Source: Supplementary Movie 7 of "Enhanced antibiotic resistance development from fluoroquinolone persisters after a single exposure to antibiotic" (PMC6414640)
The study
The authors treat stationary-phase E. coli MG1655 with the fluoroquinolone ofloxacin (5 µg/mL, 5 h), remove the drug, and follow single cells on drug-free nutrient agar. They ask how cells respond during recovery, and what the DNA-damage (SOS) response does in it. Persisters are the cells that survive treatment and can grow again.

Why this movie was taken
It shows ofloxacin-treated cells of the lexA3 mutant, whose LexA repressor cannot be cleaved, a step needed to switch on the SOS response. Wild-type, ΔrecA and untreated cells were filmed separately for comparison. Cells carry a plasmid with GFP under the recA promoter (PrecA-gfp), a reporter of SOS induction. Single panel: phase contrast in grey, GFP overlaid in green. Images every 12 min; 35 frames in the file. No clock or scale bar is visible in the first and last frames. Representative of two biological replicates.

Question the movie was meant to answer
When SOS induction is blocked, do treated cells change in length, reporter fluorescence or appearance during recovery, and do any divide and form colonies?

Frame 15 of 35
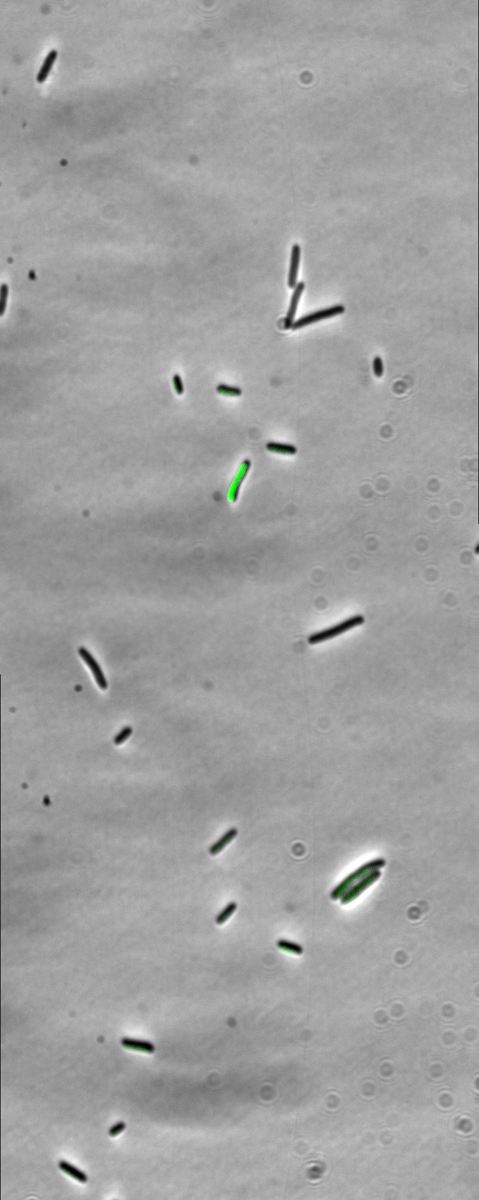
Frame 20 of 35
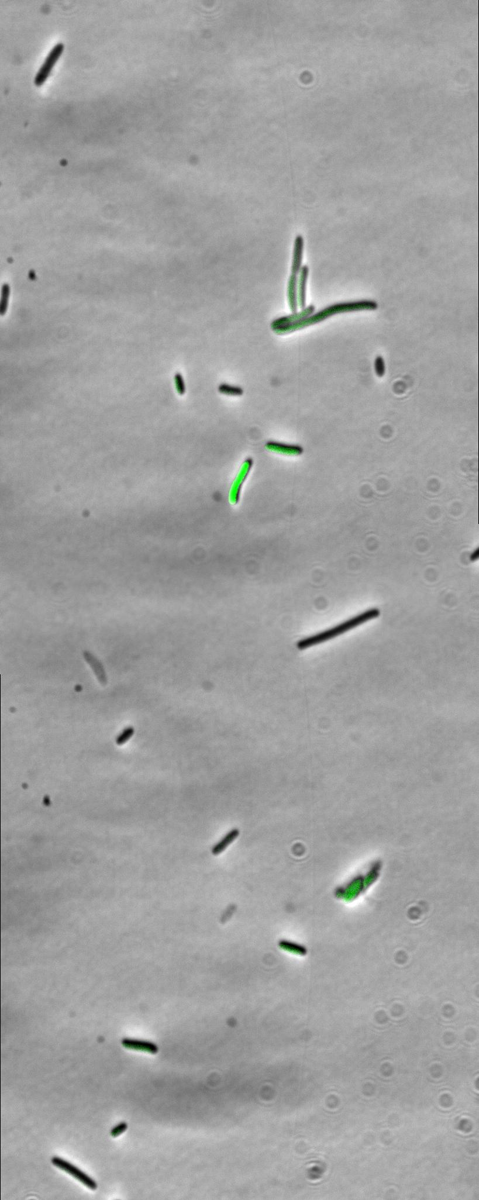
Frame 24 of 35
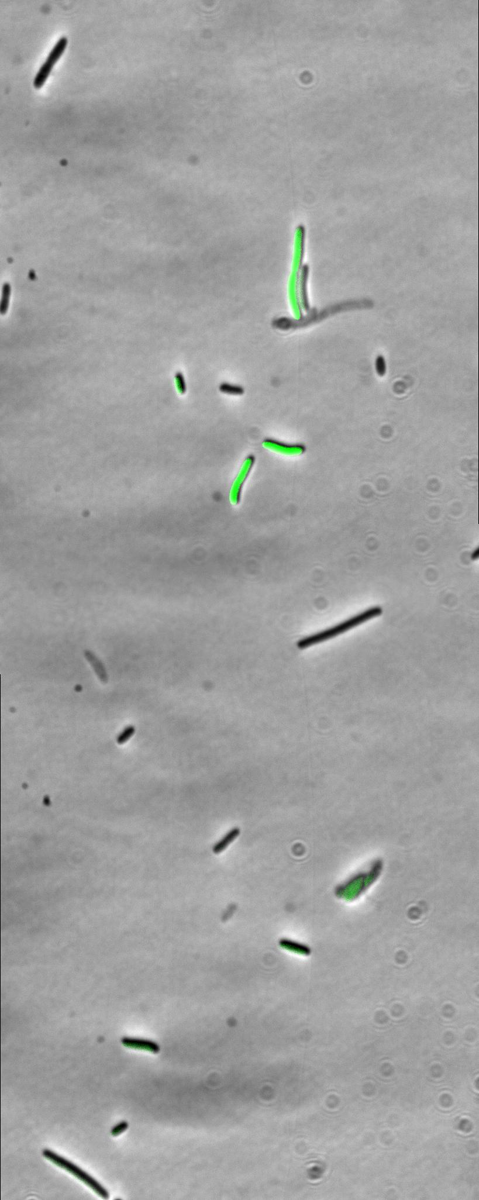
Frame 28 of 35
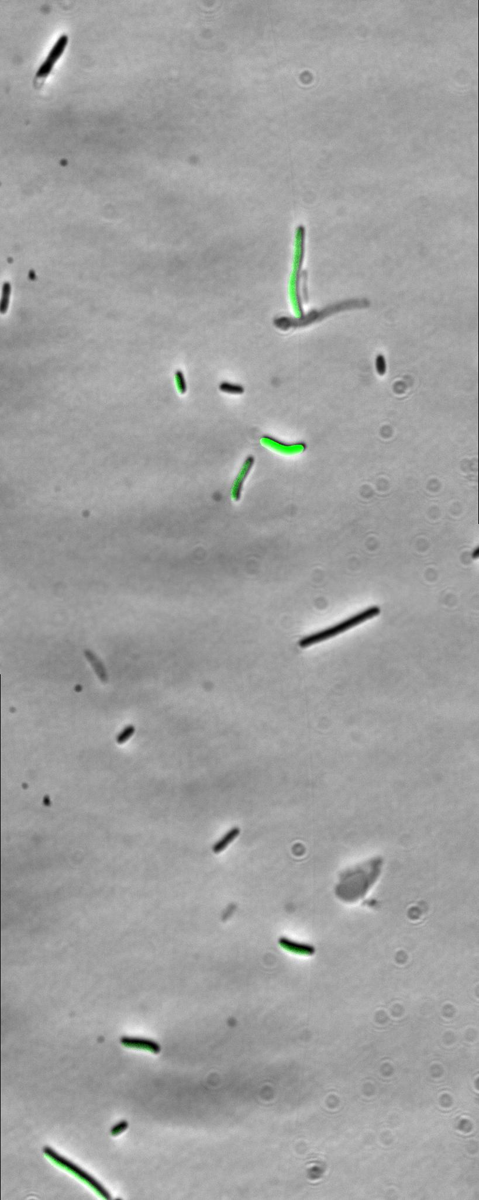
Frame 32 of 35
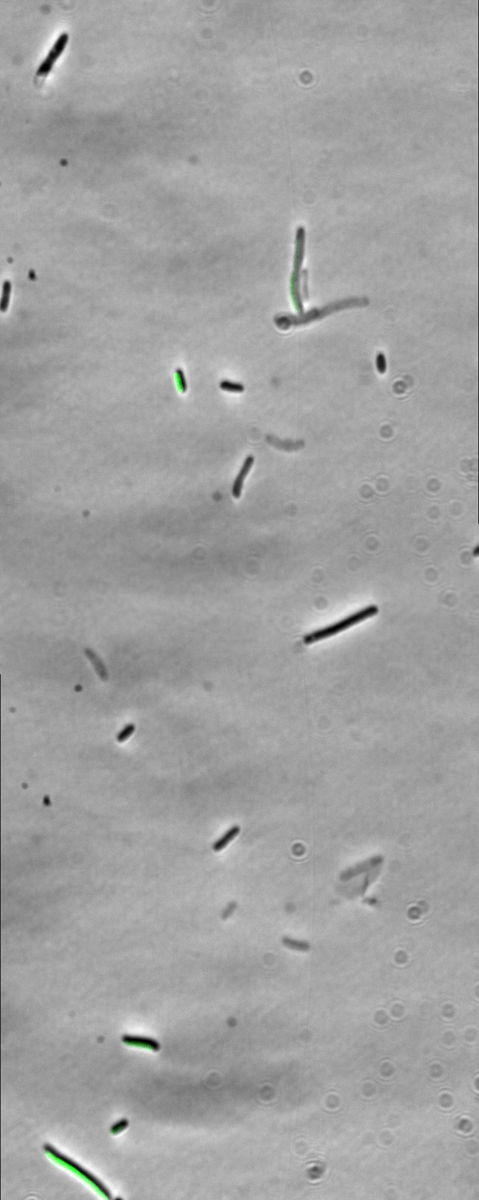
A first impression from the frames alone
PrecA-gfp surges shortly before envelope failure despite uncleavable LexA. Seen: the short rod gains signal in frames 17-19 and is a ghost at 20. The L partner and the small cell on its flank brighten in 19-22 and are empty at 23. The upright cell climbs steeply to about frame 24, then drains. The curved rod climbs from about frame 20 and collapses by 32. The left curved rod lyses without visible signal, so the surge is common but not obligatory. Known: LexA3 should block regulated induction. Inference: signal may build up once growth no longer dilutes it, plasmid copy number may climb while chromosome replication is stalled, or extra recA operators may titrate LexA3. The earlier label of leaky expression does not explain the timing before death.

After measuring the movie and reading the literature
Damage reporter brightens in some SOS-blocked cells
In drug-treated bacteria that cannot switch on the SOS damage response, a recA-driven fluorescent reporter rose strongly before the cell failed in 3 of 8 failing cells (two of them siblings), but it also rose clearly in 2 of 10 cells that stayed whole, so it is not a reliable sign of imminent death.

The decisive tests of mechanism could not be run: there is no second colour, no LexA-independent promoter, no DNA or plasmid measure and no raw fluorescence. What follows concerns display brightness in one overlay movie.

Treated lexA3 cells should keep the recA promoter shut. Three of 8 failing cells nevertheless brightened strongly, beyond growth, before failure: the L partner, its upright sibling and the right curved rod, so two lineages. The L family goes from no visible green at frame 17 to its peak at 22, and the horizontal partner is empty at 23. Two other failing cells brightened slowly or in step with growth, two were ambiguous, and the left curved rod lysed with no signal.

The link to death is loose. Two of 10 intact cells also brightened clearly, and the bottom filament stayed whole at least two hours after its steepest rise. Lead times run from 1 to 16 frames, and the right curved rod had almost levelled before failing. Any rise occurs in 7 of 8 failing and 5 of 10 intact cells (p=0.15). A matched-frame test favours failing cells (p=0.003), but it reuses the same intact cells and treats siblings as independent. The short rod's gain coincides with a field-wide step at frame 17.

Treated ΔrecA cells, which cannot cleave LexA through RecA, give partial support for an SOS-independent origin. Among 8 failing cells, 2 brighten clearly, 2 mostly follow growth, 1 is near the floor and 3 are silent; 2 intact cells also brighten. Those rises are small in display units, and gain cannot be compared between movies. Untreated lexA3 cells show no rise.

The display hides low signal and saturates high signal, while the paper plots treated lexA3 cells at no more than a few hundred units against thousands in wild type. The likeliest reading, inferred, is weak SOS-independent output of the plasmid promoter, building up in damaged but active cells and lost at envelope failure. Undiluted accumulation alone does not explain cells that were still growing. Altered plasmid dosage or loss of repressor might; neither was measured.

The nearest known result is heterogeneous recA-gfp expression in an undamaged recA strain. What remains new is small: the time course after ofloxacin in lexA3, which the source paper does not describe. The practical message is that brightness in SOS-blocked cells is neither proof of SOS induction nor a reliable sign of coming death.

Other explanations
1. Display floor, focus steps and saturation create the surge. For: field-wide step at 16-17, clipping at both ends; accounts for much of the short rod. Against: 3 failing cells and the bottom filament climb over many frames while neighbours stay flat or fall. As the whole explanation about 12%.

2. No dilution once growth stops (first reader). For: upright cell's area was flat while it rose. Against: L family and right curved rod were growing at onset; arrested cells 10, 12, 20 stay dark or fade. About 8%.

3. Plasmid copy rise or operators titrating LexA3. For: would also act in ΔrecA. Untested. As contributor about 25%, overlapping the best explanation.

4. Residual LexA3 cleavage or true SOS induction. Against: rises in some ΔrecA cells. Not excluded for the larger lexA3 rises, since gains cannot be compared. About 5%.

5. Autofluorescence of damaged cells. Against: the text says the treated promoterless plasmid control did not fluoresce (wild type only). Not tested in lexA3. About 8%.

6. A specific pre-lysis programme. Against: lead 1 to 16 frames, silent lysis, intact bright cells. About 3%.

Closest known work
NEAREST, PMC2994835 (opened at passages): plasmid recA-gfp is expressed heterogeneously in a recA-defective strain, 1.69% of cells intensely fluorescent. Same: SOS-independent recA-gfp in single cells. Left as new: a time course after fluoroquinolone, in lexA3, with a strong rise before failure in 3 of 8 failing cells, and rises in intact cells.
PMC6414640 (source, opened at passages): same data, plotted on a scale where it looks flat.
PMC11077951 (opened at passages): lexA3 lowers persistence of two-chromosome cells; no reporter time-lapse of dying lexA3 cells in what I read.
PMC5738893 (opened at passages): promoter-GFP under ampicillin in lysed and surviving cells; no pre-lysis surge in what I read.
Abstract openings only: PMC3912069 (uvrB expressed despite LexA3 in rpoB-gyrA mutants), PMC6015884 (DnaA and LexA regulate uvrB), PMC4353708 (SOS-triggered colicin reporter time-lapse).

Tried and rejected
Short rod as a clean surge: weakened by the field-wide step. Fixed lead before failure: rejected, 1 to 16 frames. Rise exclusive to failing cells: rejected, 2/10 intact rise clearly. Simple undiluted accumulation: rejected for the L family and right curved rod. Converting overlay green to GFP units or comparing movies' gain: not possible. Matching Fig. 2g/h to this field by eye: no match found. Plasmid-copy searches gave nothing directly useful. An earlier draft counted ΔrecA cell 22 and pair 19 as full support; their intensity barely rose, so they are now counted as growth-like.

